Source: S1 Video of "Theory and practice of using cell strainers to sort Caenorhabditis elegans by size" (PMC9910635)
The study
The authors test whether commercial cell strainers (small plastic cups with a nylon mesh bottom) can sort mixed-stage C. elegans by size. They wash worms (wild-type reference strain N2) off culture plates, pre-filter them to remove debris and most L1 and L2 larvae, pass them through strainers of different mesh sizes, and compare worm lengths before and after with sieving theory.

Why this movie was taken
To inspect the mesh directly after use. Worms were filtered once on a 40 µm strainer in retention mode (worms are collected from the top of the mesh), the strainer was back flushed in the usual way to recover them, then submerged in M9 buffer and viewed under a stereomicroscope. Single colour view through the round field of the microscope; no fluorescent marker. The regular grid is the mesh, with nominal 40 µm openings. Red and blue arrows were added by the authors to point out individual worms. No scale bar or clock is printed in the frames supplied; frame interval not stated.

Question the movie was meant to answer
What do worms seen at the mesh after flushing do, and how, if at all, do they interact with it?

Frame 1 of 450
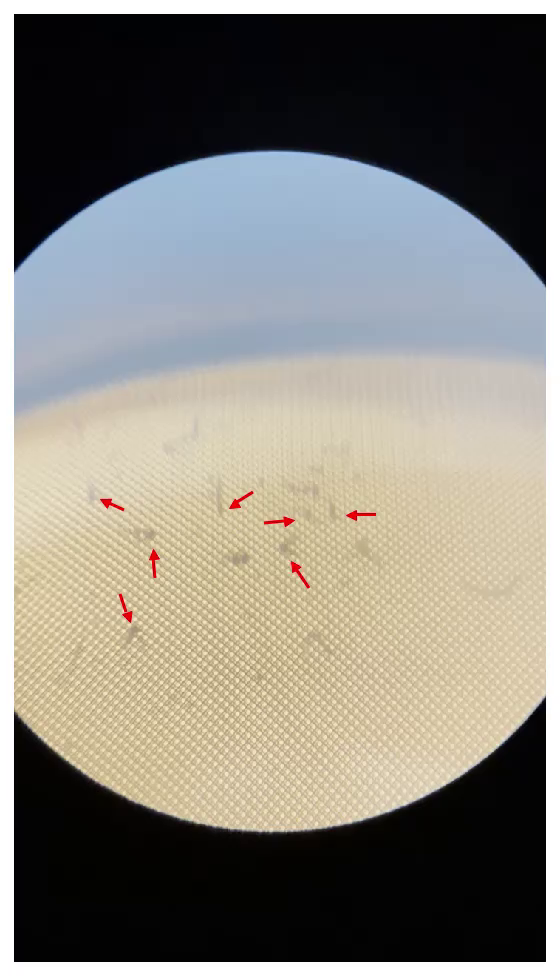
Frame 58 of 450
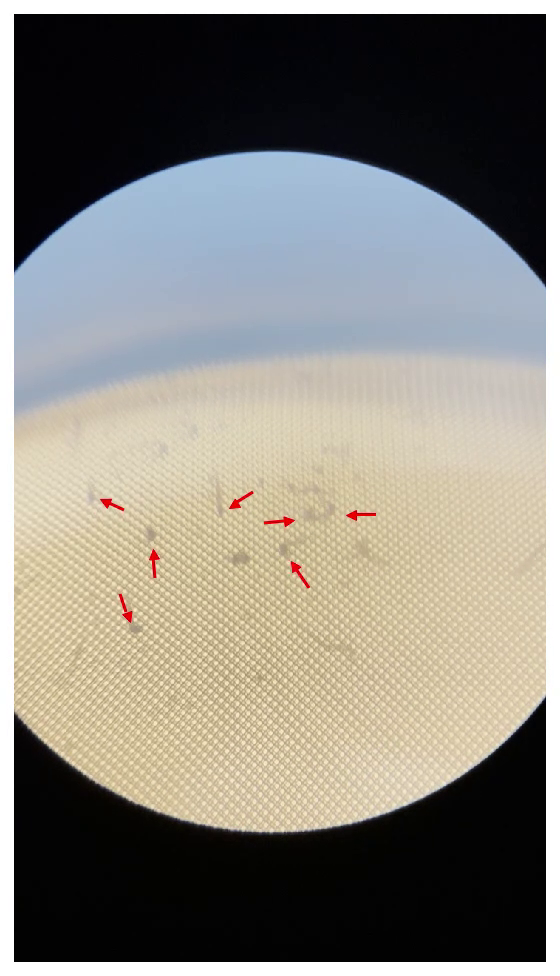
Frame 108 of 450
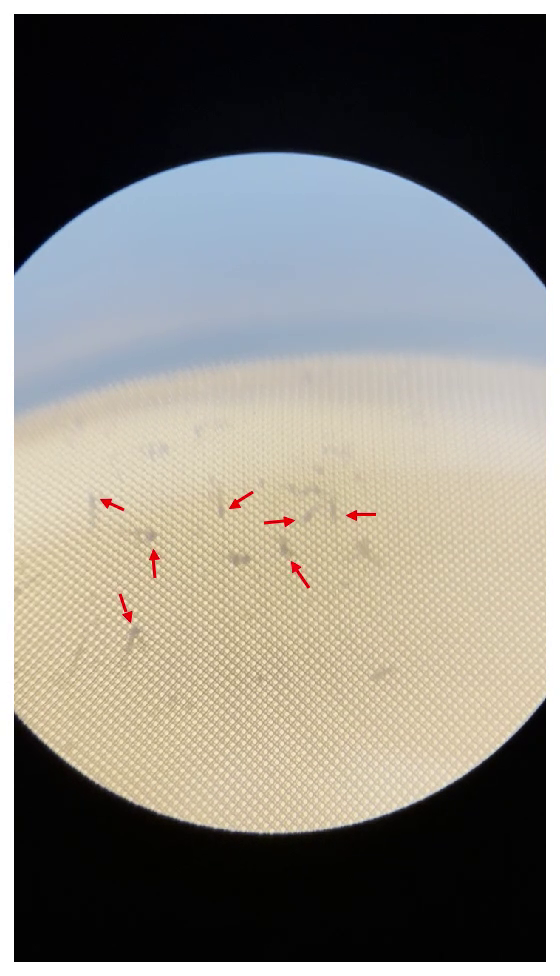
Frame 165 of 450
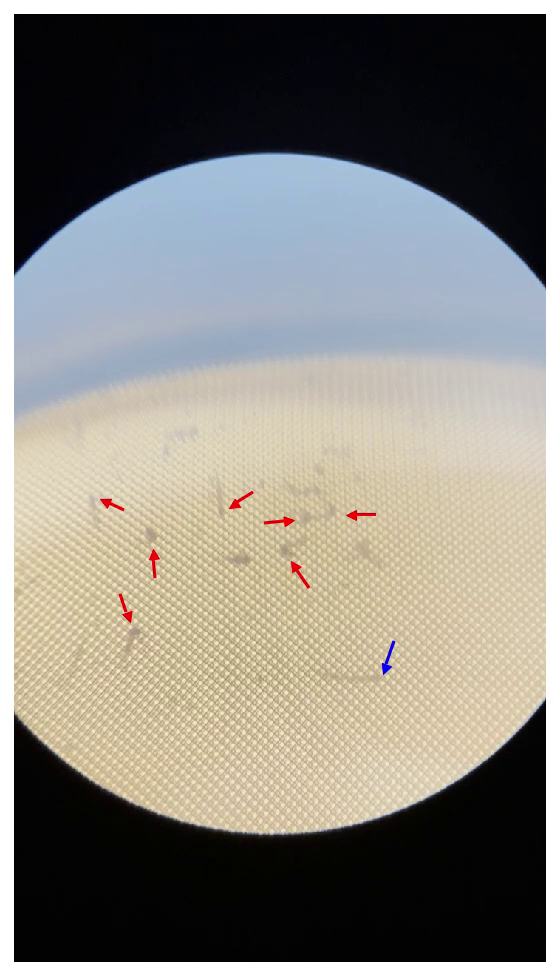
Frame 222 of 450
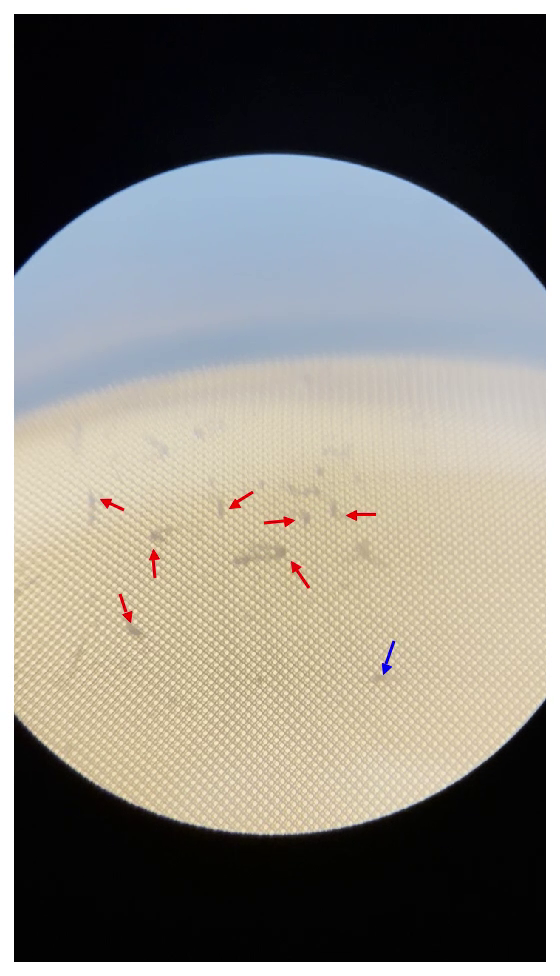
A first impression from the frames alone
A free worm becomes held at the mesh with no visible flush or push. Seen: this worm travels until about frame 77. From about frame 116 one end stays at a single site while the body swings to either side. Its position at frames 103-108 matches the later hinge, so it is very probably the same animal. Inference: its own movement put a tapered end into an opening, so motility can load pores after sorting. Passive sieving by width does not predict this. It is one event, and the pore entry itself is not resolved.

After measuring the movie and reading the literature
A swimming worm gets caught in the strainer
In this one clip, one of two clearly free-swimming worms over a submerged strainer stops, curls up and is then held by one end at a single spot to the end, an event the authors marked with a blue arrow and describe in their video legend.

What cannot be tested comes first. This is 1 event in 1 movie, with no immobile-worm control, no tracer of flow and no view of the end inside an opening. The claim is limited to this animal: a free swimmer became held at one place on a used 40 µm strainer in buffer, with no visible flush or jolt.

That much is seen. One of two clearly free swimmers is followed in sampled frames from 1 and in every frame 91-108, and its trace runs unbroken into the held phase. It stays roughly in place for 56 frames, moves 50 px, about six mesh periods, by frame 75, then hardly travels while it curls. At frames 104-108 its outline collapses. From frame 109 it swings about one point, fixed to about one mesh period and unchanged across a later camera bump. It switches sides 32 times, at about 1.9 Hz if the clip is 30 fps (frame rate inferred). The mesh shows no jolt from frame 6 to 280. Six of six red-arrowed worms also keep their sites to the end, but all were there from the start.

Why it is held is inferred. Entry into an opening by its own swimming is my best reading, at about 70%. Three measurements count against it. The visible length does not clearly drop after holding, and the other swimmer also moved right, so a weak current is possible. The site was 1.5 SD darker than its surroundings before the worm arrived, so faint debris is not excluded. A debris spot as dark as the darkest one in view would have been detected. The dash and stop, and opposite vertical movement of the two worms, speak against uniform flow.

The paper reports the event. Its S1 Video legend describes a swimming worm that gets caught, at the blue arrow, "suggesting that worms actively interact with the mesh in some cases". The Discussion links swimming ability to how worms meet the mesh, and Fig 7 gives the fraction neither passed nor retained. The text says 4 s and the legend 15 s; arrow onset at frame 109 fits 4 s. In a parasite assay, motile larvae already pass a 20 µm mesh by their own movement.

The observation is confirmed, the mechanism partly supported, and nothing of substance is new. Comparing capture of motile and immobilised worms of matched width in still buffer would settle the cause.

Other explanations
1. Passive carriage by residual flow or settling (about 13%). FOR: the other free swimmer also moved right, x=494 to 541 over frames 9-73, a similar net distance. No drifting particles were available as flow tracers: the one dark speck followed stayed within 1 px, probably fixed to the mesh, and the empty mesh shows no clear moving object. So flow is unmeasured. AGAINST: the two worms moved in opposite y directions and this one moved in one dash and stopped, unlike uniform flow.

2. End stuck to debris, a fibre or the mesh surface (about 15%). FOR: before arrival the site's contrast is -0.95 against a local mean of -0.14, SD 0.54, that is 1.5 SD darker; faint debris is not excluded. Length is not lost. AGAINST: nothing like the known dark spot (contrast -10.2 by the same measure) is there, and none is visible by eye.

3. Two animals (under 2%): excluded in practice by continuity.

4. Camera or registration artefact (under 1%): the hinge agrees across the bump.

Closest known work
PMC9910635 (source, opened): same animal, same event, same interpretation. Left over here: only the frame of holding, the track and the hinge position, which are measurements and not a new finding.

PMC11458022 (opened): motile Strongyloides ratti larvae migrate through a 20 µm mesh over 24 h. Same: self-driven entry into mesh openings. Differs: species, time scale, and larvae pass through instead of being held.

PMC12021249 (opened, passages only): C. elegans embryos isolated with mesh filters, citing the source paper. The passages returned do not report live worms caught in mesh.

PMC2430527 (abstract only): C. elegans moving among posts in liquid.

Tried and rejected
One pre-arrow background failed after about frame 147, because the mesh pattern moved; separate backgrounds for frames 1-108, 109-279 and 305-450 recovered the visible swings. Frames 280-304 were left out.

A rise in whole-field difference at frames 77-86 is not a jolt: mesh shift changed by about 0.3 px and brightness rose slightly. The cause (exposure or compression) is inferred.

Flow from passive specks: no usable tracer. Debris at the site: 1.5 SD darker, inconclusive. Shortening of the visible body as evidence of entry: not found. Worm width against the opening: not attempted, as tilt and scale are unknown. A second event at upper left: not accepted. Literature searches found nothing closer than the source.

